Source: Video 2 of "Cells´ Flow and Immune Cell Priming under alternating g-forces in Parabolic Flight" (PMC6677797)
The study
The authors expose human blood cells to the changing gravity of parabolic flight. They test how peripheral blood mononuclear cells (PBMCs) attach to adhesion molecules under flow and, separately, how whole blood responds to antigens.

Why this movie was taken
It is the representative flow-chamber recording for microgravity; a companion video shows 1 g. Donor PBMCs are pumped at 0.4 ml/min (calculated shear stress 0.05 Pa near the slide) over a slide coated with ICAM1 and PSGL-1, and recorded near the inlet with a 40x objective and CCD camera. Greyscale, single view, with no fluorescent marker described. The supplement says the first two seconds are hypergravity (1.8 g), followed by the transition to microgravity. The authors count as rolling those cells that move clearly slowly, relative to all fully visible cells. The printed clock runs from 07:55:26 to 07:55:50 (15-09-2017), about 24 s. No scale bar; flow direction is not stated.

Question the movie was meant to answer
How do PBMCs move through the chamber, and does their interaction with the coated surface depend on gravity?

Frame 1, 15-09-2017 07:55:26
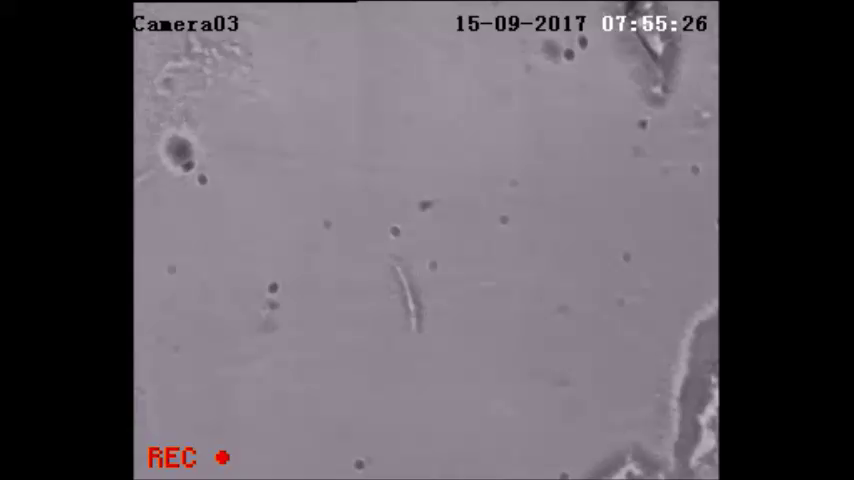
This is a stripped-down vessel wall: donor PBMCs, mainly lymphocytes and monocytes, are carried over a slide bearing two adhesion ligands. In other systems, L-selectin on leukocyte microvilli binds PSGL-1 through fast, force-sensitive bonds. As bonds form in front and break behind, the cell rolls slowly. The integrin LFA-1 binds ICAM1 and can slow or arrest the cell once activated, normally by chemokines, which are not mentioned here. A cell must first reach the wall. Being slightly denser than the medium, PBMCs sediment, so 1.8 g should press more of them toward the slide, and microgravity should remove that supply. The experiment therefore probes both delivery to the surface and bonding itself.

According to the supplement, the chamber is now in hypergravity. One body is a good candidate for a PBMC: a large, dark, sharply haloed disc beside a surface deposit, so it lies near the focal plane and probably close to the slide. The many compact spots are not cells. They occupy the same places in the companion 1 g recording made about 20 minutes earlier over a differently placed slide, so they are dirt in the optics. The sharply textured masses and the curved filament are far bigger than the cell and are probably surface deposits; their sharpness shows that the slide itself is in focus. One frame cannot tell whether the cell is rolling, attached or drifting.

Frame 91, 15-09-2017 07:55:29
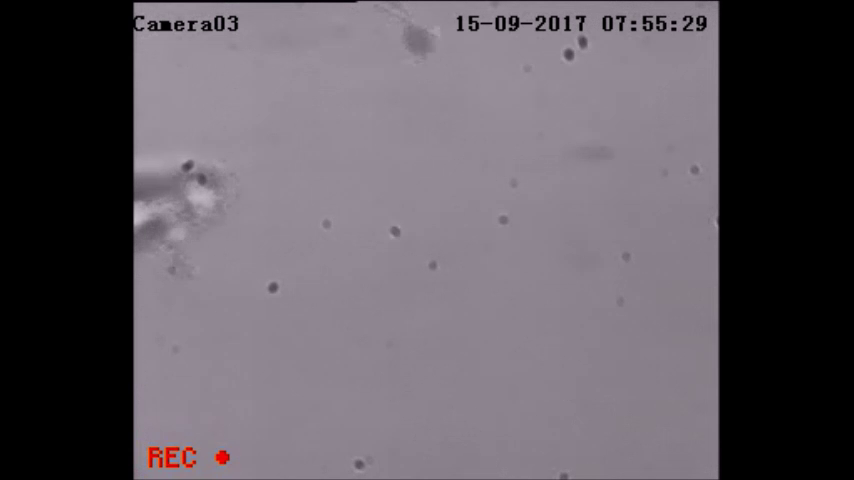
In the hypergravity seconds, PBMCs travel slowly and in sharp focus, close to the coated slide. If a sharp cell is about 8 µm across, the first averages about 140 µm/s and only about 80 µm/s in its first third of a second, advancing in stops and starts. The second takes a full second to cross, slowing to roughly 100 µm/s midway. A third, around the end of hypergravity, crosses in half a second at about 300 µm/s.

In the companion 1 g recording, the cells marked as rolling cover much the same range as the first two, roughly 75–245 µm/s. In other work, selectin rolling at 0.05 Pa was defined as slower than 125 µm/s (PMC5663538). The first two are therefore possible rollers, although a free cell skimming the wall at this shear might also move at only 100–200 µm/s, so speed alone does not prove bonds.

Around the 28th second the slide shifts and goes out of focus: the filament fades while the neighbouring mass has hardly moved, and the deposits lose their texture. That loss cannot be read as microgravity breaking adhesion. It also means that later slow cells on the slide would be harder to recognise. A blurred mass at one side now lies in view as the slide drifts, and the next cell is only just entering.

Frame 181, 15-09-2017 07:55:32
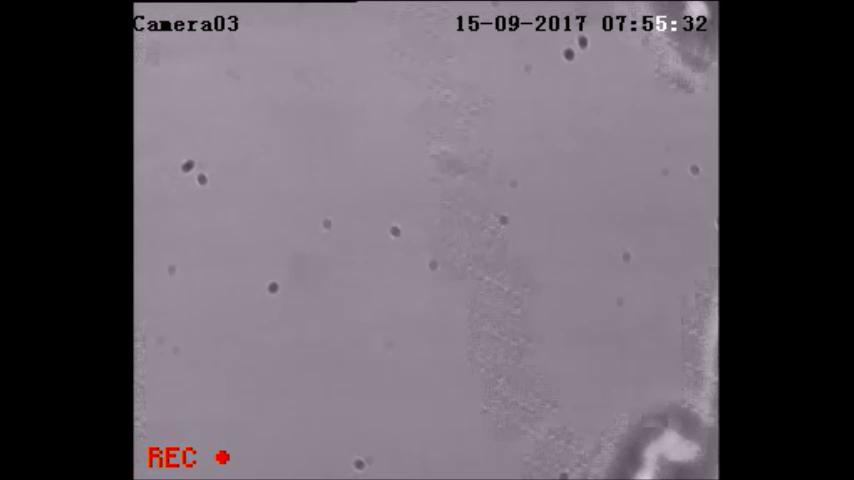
PBMCs now cross faster than they did in hypergravity and none is captured, in the early microgravity period given by the supplement. Three clear bodies pass, near the 29th, 30th–31st and late 31st seconds. The first takes about half a second; the other two cover most of the field in about a quarter of a second, very roughly 400–500 µm/s if a sharp cell is about 8 µm across. The last is large, dark and strongly haloed. These speeds suggest cells riding somewhat higher in the shear flow rather than held at the wall. The tracks behind them are video-compression residue, not membrane tethers.

The irregular mass slides out of view while others enter from the opposite side, all creeping slowly the same way, across those tracks. That fits a drifting slide rather than cells rolling with the flow.

Microgravity removes settling but does not itself lift cells off the wall. PBMCs typically sediment only a few micrometres per second at 1 g, so three seconds of lost settling should displace them by only about one cell diameter. The faster passage therefore fits early loss of wall contact, but three cells and a simultaneous focus change are too little to credit it to gravity.

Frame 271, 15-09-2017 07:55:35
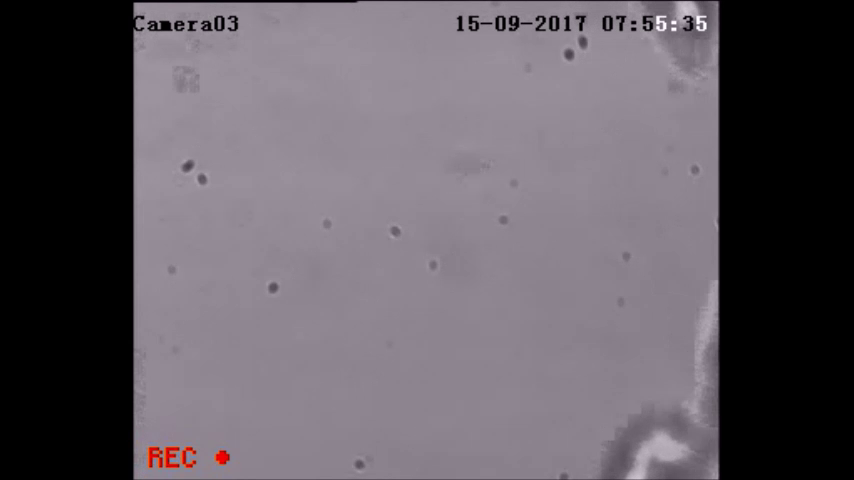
PBMCs stream past the coated slide without lasting capture, now several seconds into the reported microgravity. Four dark, blurred bodies cross in turn, each in roughly half a second or less, at very roughly 260–380 µm/s if a sharp cell is about 8 µm across. The last seems to hesitate for about a tenth of a second just inside the upstream edge and then leaves at the usual speed; a brief tether could do that, but its image there is faint and updated poorly. Otherwise nothing suggests bonds are braking them.

Low force may itself limit capture: in other work, L-selectin rolling needs shear above a threshold, because its catch bonds are short-lived when little force acts on them (PMC5437312). At 0.05 Pa this could act at any gravity.

The large masses sway in and out of view together with little net displacement, which looks like slide or stage wobble, probably vibration, rather than a steady creep. Slow rolling would be hard to recognise against it.

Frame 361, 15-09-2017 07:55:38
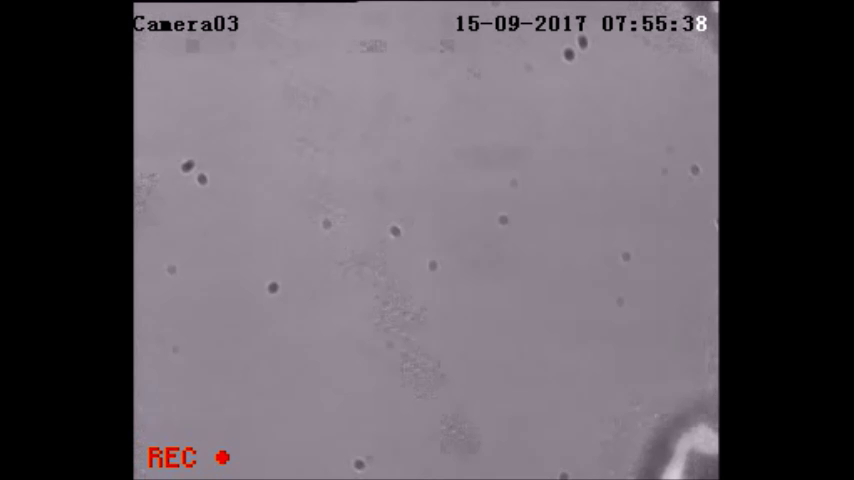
PBMC delivery almost stops for about two and a half seconds, then resumes. No clear cell crosses until late in the 37th second; only a few faint flecks appear, which may be small or fast bodies the video records poorly. Then one blurred body crosses most of the field in under 0.3 s, very roughly 470 µm/s if a sharp cell is about 8 µm across, leaving a slanting string of residue patches, and another is glimpsed at the side edge. That speed fits a cell carried by the flow, with no sign of bonds slowing it. Nothing visibly rolls or stays attached.

Several seconds of lost settling could now matter. At roughly a few micrometres per second at 1 g, cells forgo perhaps tens of micrometres of descent, so fewer newly entering PBMCs should reach the ligands. The gap would fit that, but chance or uneven pumping could make one too.

The large masses swing back and forth together, so the slide is still wobbling.

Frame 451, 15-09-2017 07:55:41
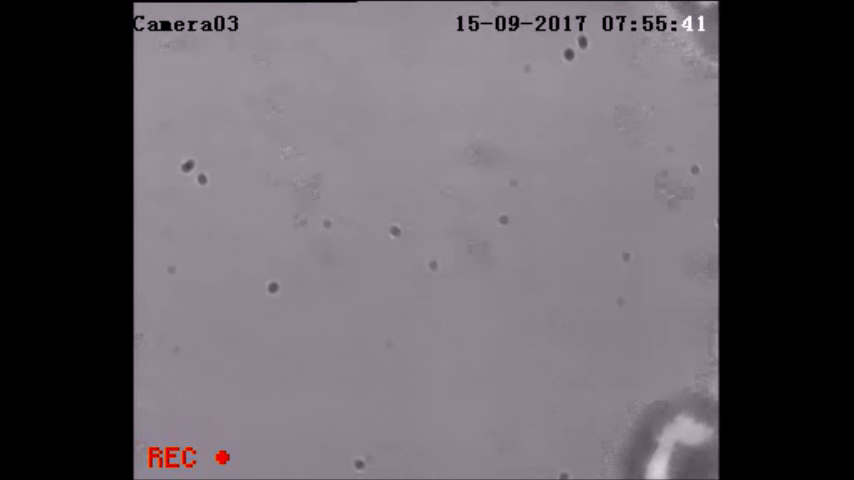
PBMC delivery surges about 13 seconds into reported microgravity, still without visible capture. At least nine dark bodies, probably cells, cross during this interval, against only one or two clear ones in the previous three seconds. They come in clusters: about four around the turn of the 39th second, one alone later in it, and four or five in the 40th, including a pair travelling side by side. The lone cell crosses nearly the whole field in about 0.27 s, very roughly 480 µm/s if a sharp cell is about 8 µm across, and the others are similar. This suits free transport some way off the wall rather than rolling.

The decline expected from lost settling is therefore not apparent in traffic, but this does not show that settling is irrelevant: the flow carries in suspended cells at any gravity, and blurred, fast bodies need not be touching the ligands. What should fall is the share of slow cells near the wall, and none is seen here.

Neighbouring cells leave parallel residue tracks that bend sideways together, which points to shared chamber motion or flow disturbance, not individual bonds. The large masses swing in and out of view meanwhile.

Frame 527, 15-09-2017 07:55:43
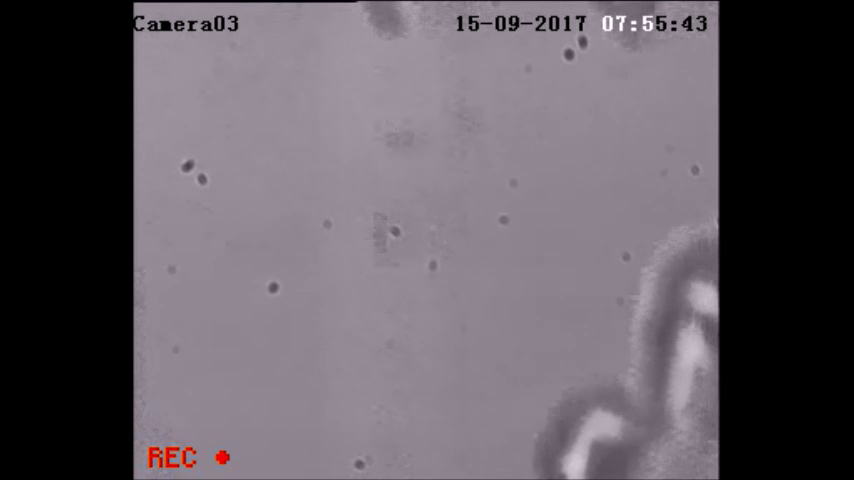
About 15 seconds into reported microgravity, one body, probably a PBMC, arrives and is held, while others still pass freely. The free ones cross separately, at the turn of the 42nd second and on either side of it, each in about a third of a second, with no sign of selectin-type braking.

The held body reaches the upstream edge of the view early in the 42nd second. Just before, the same patch of slide was in view and empty, so this is a newcomer rather than an old deposit. It stops within about a tenth of a second and stays for at least 1.3 s. As the slide swings sideways by about three cell widths, the body keeps its place relative to the large masses to within about a quarter of a width. Along the flow it advances by only about two micrometres, if that.

This is arrest, or something like it, rather than rolling. Bonds to ICAM1 or PSGL-1 could hold it, and so could snagging on a deposit at or just beyond the edge; blur prevents a choice. It also shows how slide motion could mimic the "clearly slow" movement the authors use to identify rolling.

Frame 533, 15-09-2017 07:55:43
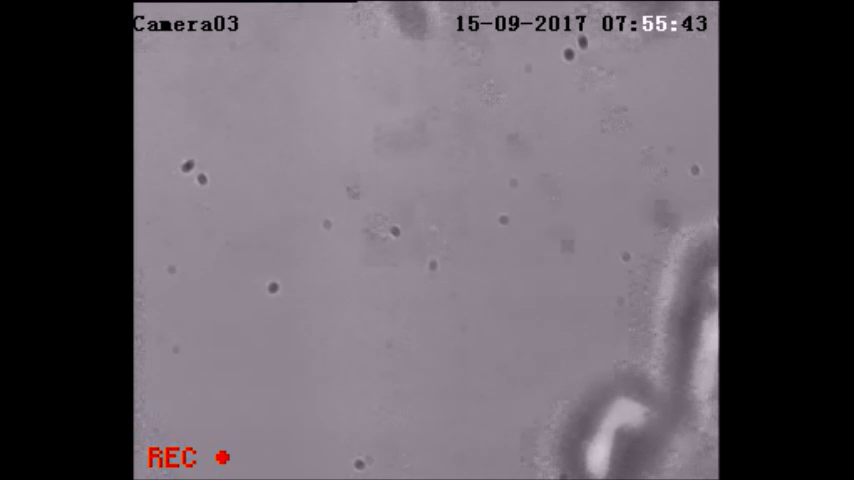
The held body, probably a PBMC, is just beginning to slip downstream, while free cells are swept past it. Through most of this interval it still moves sideways exactly with the large masses, as something fixed to the slide would. In the last frame its leading edge is more than half a cell width further downstream relative to them, the first real advance since it stopped about 1.5 s earlier.

At least one other body, probably a free PBMC, passes between it and the upper-corner mass on a diagonal path. It covers about nine sharp-cell diameters in roughly 0.15 s, several hundred µm/s, with no sign of the braking that selectin bonds would cause. A cell almost touching the wall at 0.05 Pa should manage only perhaps 100–200 µm/s, so this one probably travels several micrometres or more above the ligands, too far for microvilli to bind.

The passing cell does not visibly strike the held one. The slip is more likely to reflect failing bonds or a loosening snag under steady drag, possibly helped by the wobble.

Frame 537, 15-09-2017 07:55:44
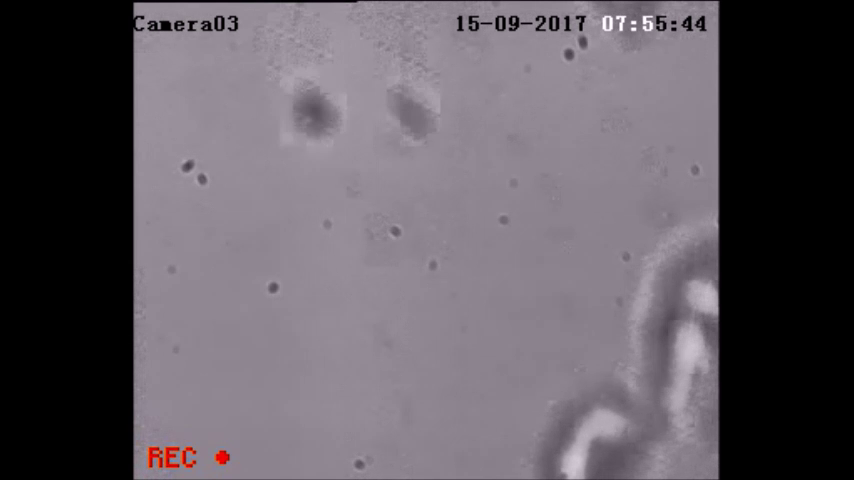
The body held for about 1.5 s lets go and is swept off by the flow. In roughly 0.1 s it leaves the upstream edge and moves down the field by about three sharp-cell diameters, while a second body appears beside it from upstream at full speed. The released body accelerates: very roughly 230 µm/s at first and then about 300 µm/s, if a sharp cell is about 8 µm across, against the several hundred µm/s of a free cell. Nothing remains where it was held, although that patch of slide is still in view, so it was not a fixed deposit.

This sequence of arrival, hold and release is what a short-lived adhesion would look like, with the last bonds breaking under drag. A cell or clump snagged on a surface deposit and then shaken loose by slide wobble would look the same. Its rapid gain in speed favours something that was held a little above the slide, or that lifts away quickly, over a cell resuming rolling.

The neighbour is more than three cell diameters to the side, so a direct collision is unlikely, though it could have disturbed the flow.

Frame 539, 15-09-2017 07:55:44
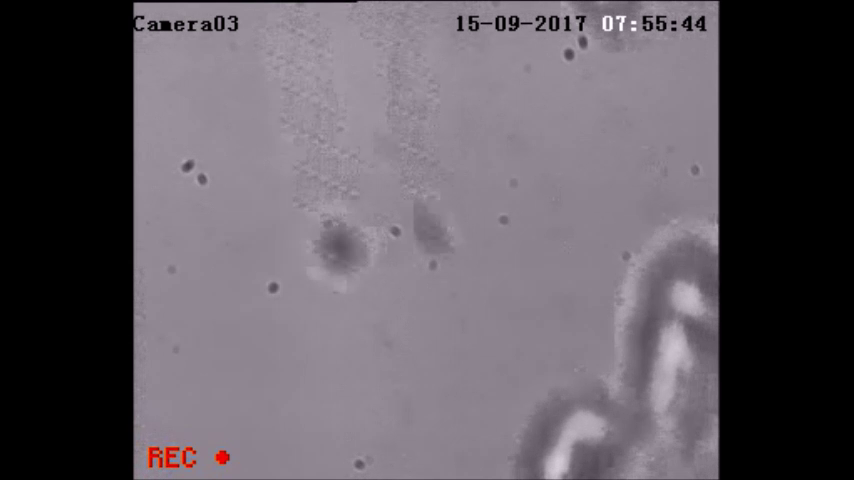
The released cell is now moving almost as fast as the free cell beside it, with no sign that ligand bonds slow either one. Both bodies advance by about five sharp-cell diameters since the last frame. At about 8 µm per sharp cell that is very roughly 500 µm/s, with the former captive only slightly the slower. It has gone from rest to nearly full flow speed in about a quarter of a second.

Cells in shear flow can reach such speeds only some micrometres above the wall, so the released cell has probably lifted clear of the ligands, or had been held on something standing above them. A cell that was rolling, re-forming bonds as it went, should have stayed slow.

Meanwhile the large masses shift sideways together, opposite to the cells' slight sideways drift. The cells are therefore no longer moving with the slide, as the captive did. Brief, weak bonds could still go unseen, but no lasting contact is forming.

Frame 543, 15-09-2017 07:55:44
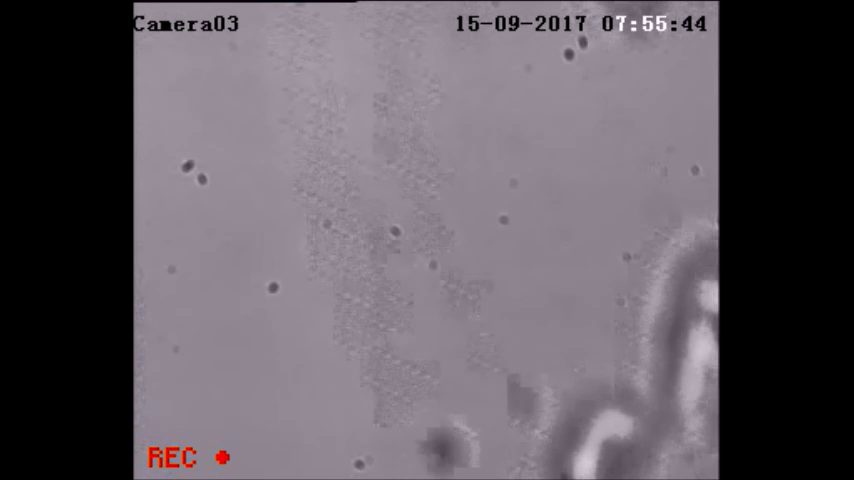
The free cell and the released one, both probably PBMCs, stay with the flow right across the field, and neither rolls or is caught by the coating. They advance by close to eight sharp-cell diameters. Both cover more ground in the second part of the interval than in the first, but so does every cell at this point in a cadence that repeats each fifth of a second: the recording shows one camera image and then two. Neither cell is speeding up as bonds break.

The released cell falls a little further behind. It is probably slightly nearer the slide, or held back by slower fluid around the masses it approaches; renewed bonding is possible but not needed.

The masses shift sideways the same way as the cells, but the cells go about three times as far, so slide wobble explains only part of their oblique path. The rest is the normal slant of the flow across this view.

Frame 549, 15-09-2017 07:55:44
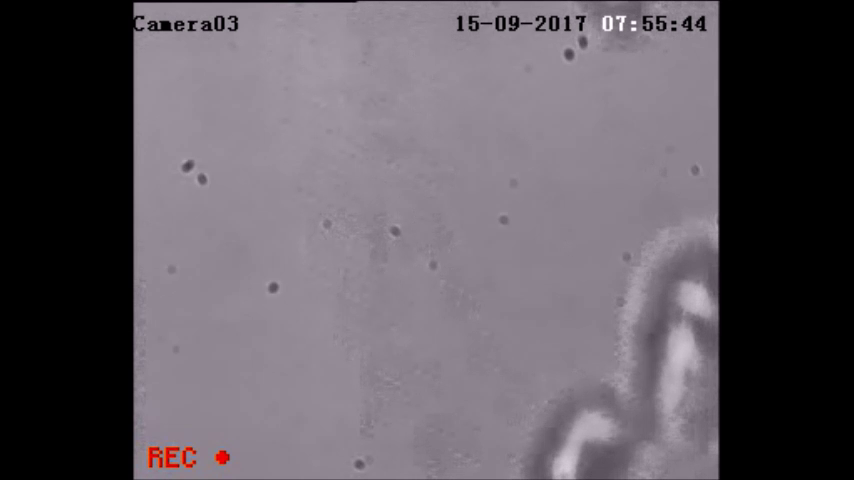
Both bodies, the free cell and the released one, leave view without being caught, ending a passage across the whole field with no further arrest. The leading one was already at the downstream edge and the other was beside the large masses, yet both are gone by the next available frame, leaving only fading residue. A rolling cell would still be in view, so this is transport by the flow. The prompt loss of the second argues against renewed bonding, though the masses could have hidden its exit or even a brief contact.

No new cell enters, a gap too short to mean that delivery is falling in microgravity. The patch of slide where the captive sat remains empty, so its capture left nothing behind.

The large masses drift back together, against the cells' earlier sideways direction. This reversal again points to slide wobble, since the flow left no cell behind to follow.

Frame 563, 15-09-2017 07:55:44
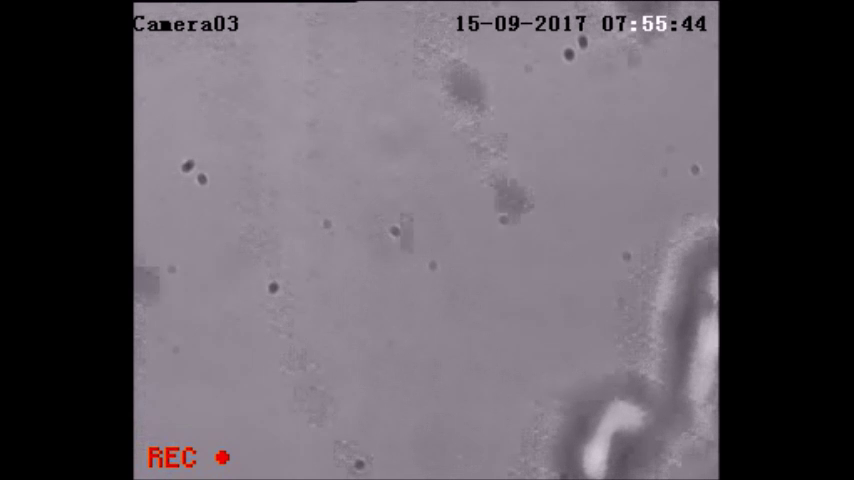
PBMCs reach the coating again after the brief gap, and the first to arrive is carried through without being caught. It enters at the upstream edge and crosses nearly the whole field in roughly a third of a second, very roughly 440 µm/s if a sharp cell is about 8 µm across. That is clearly faster than the slow, sharply focused cells of the hypergravity seconds.

Its progress looks uneven, short just after entry, then long, then short again. The short steps come at the same regular points in the video's timing as for other cells, and once that is allowed for it moves steadily. It was therefore not tethered on the way.

Two more bodies follow further across the chamber, one behind the other on a single oblique path, and a third shows at the side edge. The pair are separate cells on nearly one streamline. The masses shift back sideways with the cells' drift, by far less than the cells travel.

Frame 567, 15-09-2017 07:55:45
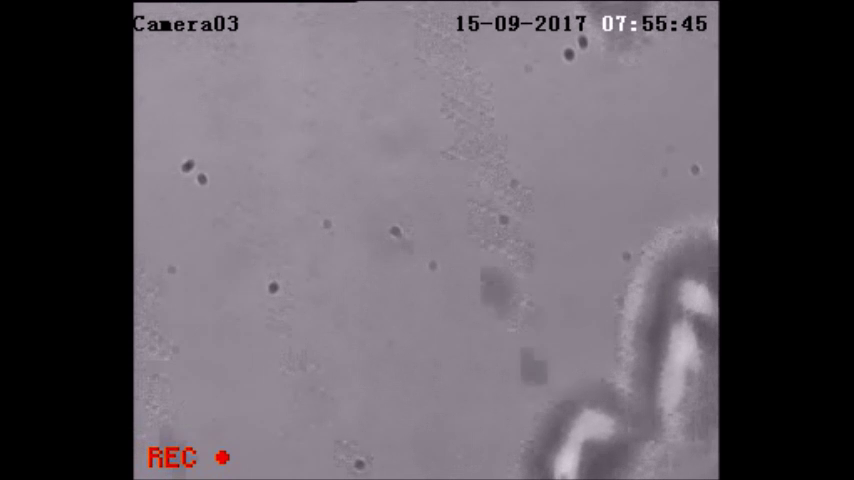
At least three bodies, probably PBMCs, are swept past the coating together, and none is caught. The pair both advance through the middle of the field on closely parallel paths. The third, near the opposite side, travels a comparable distance and is fading near the downstream edge.

All three cover more ground in the later part of the interval. Cells this far apart would not break bonds in unison; the step spans two camera images rather than one.

The rear cell gains about one cell diameter on its leader. It may ride higher, where shear flow is faster; weak braking of the leader is possible, but its blocky image makes its position unreliable.

The masses shift sideways together, against the cells' drift, again as slide wobble would.

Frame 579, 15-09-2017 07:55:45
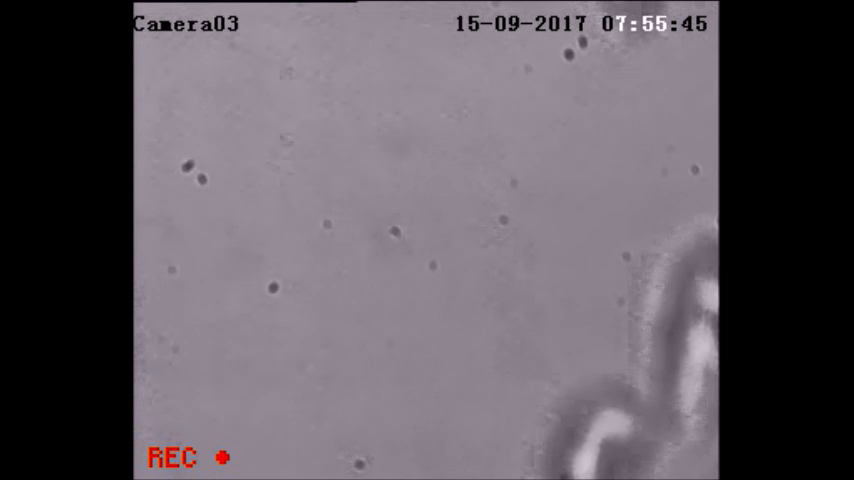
The last three bodies, probably PBMCs, clear the coating without being caught, and free delivery then pauses. A dark body reaches the flank of the lower mass just after the interval begins. It is most likely the rear member of the pair, having kept its pace, and its leader has already left. The body is gone by the next view, although the mass could hide a brief contact. Nothing here supports bonding having slowed either cell.

For the rest of the interval, about a third of a second, no clear cell appears. So short a gap fits patchy delivery and cannot show a microgravity effect.

The masses wobble sideways together by under one cell width. A fixed spot emerges from the retreating halo, as dirt in the optics would and an arrested cell on the moving slide would not.

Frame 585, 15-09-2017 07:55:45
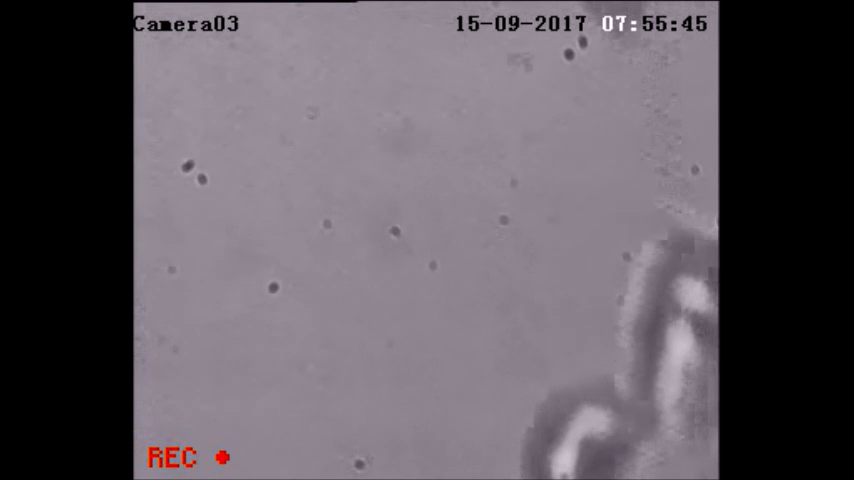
Delivery resumes after the short pause: one new body, probably a free PBMC, enters beside the upper-corner mass and is carried toward the masses downstream without evident capture. Even its shorter step fits a free cell, very roughly 400 µm/s if a sharp cell is about 8 µm across, because that step spans only one camera image. No tether is needed to explain it.

The cell is then lost as its residue reaches the edge of the tall mass, where a blocky dark patch may be the cell itself. The overlap hides whether it touches the mass. These masses are the nearest thing to an obstacle in the chamber, so cells passing over or round them could meet slower fluid and stick there unseen.

The masses shift sideways together by a little over half a cell width, continuing the wobble.

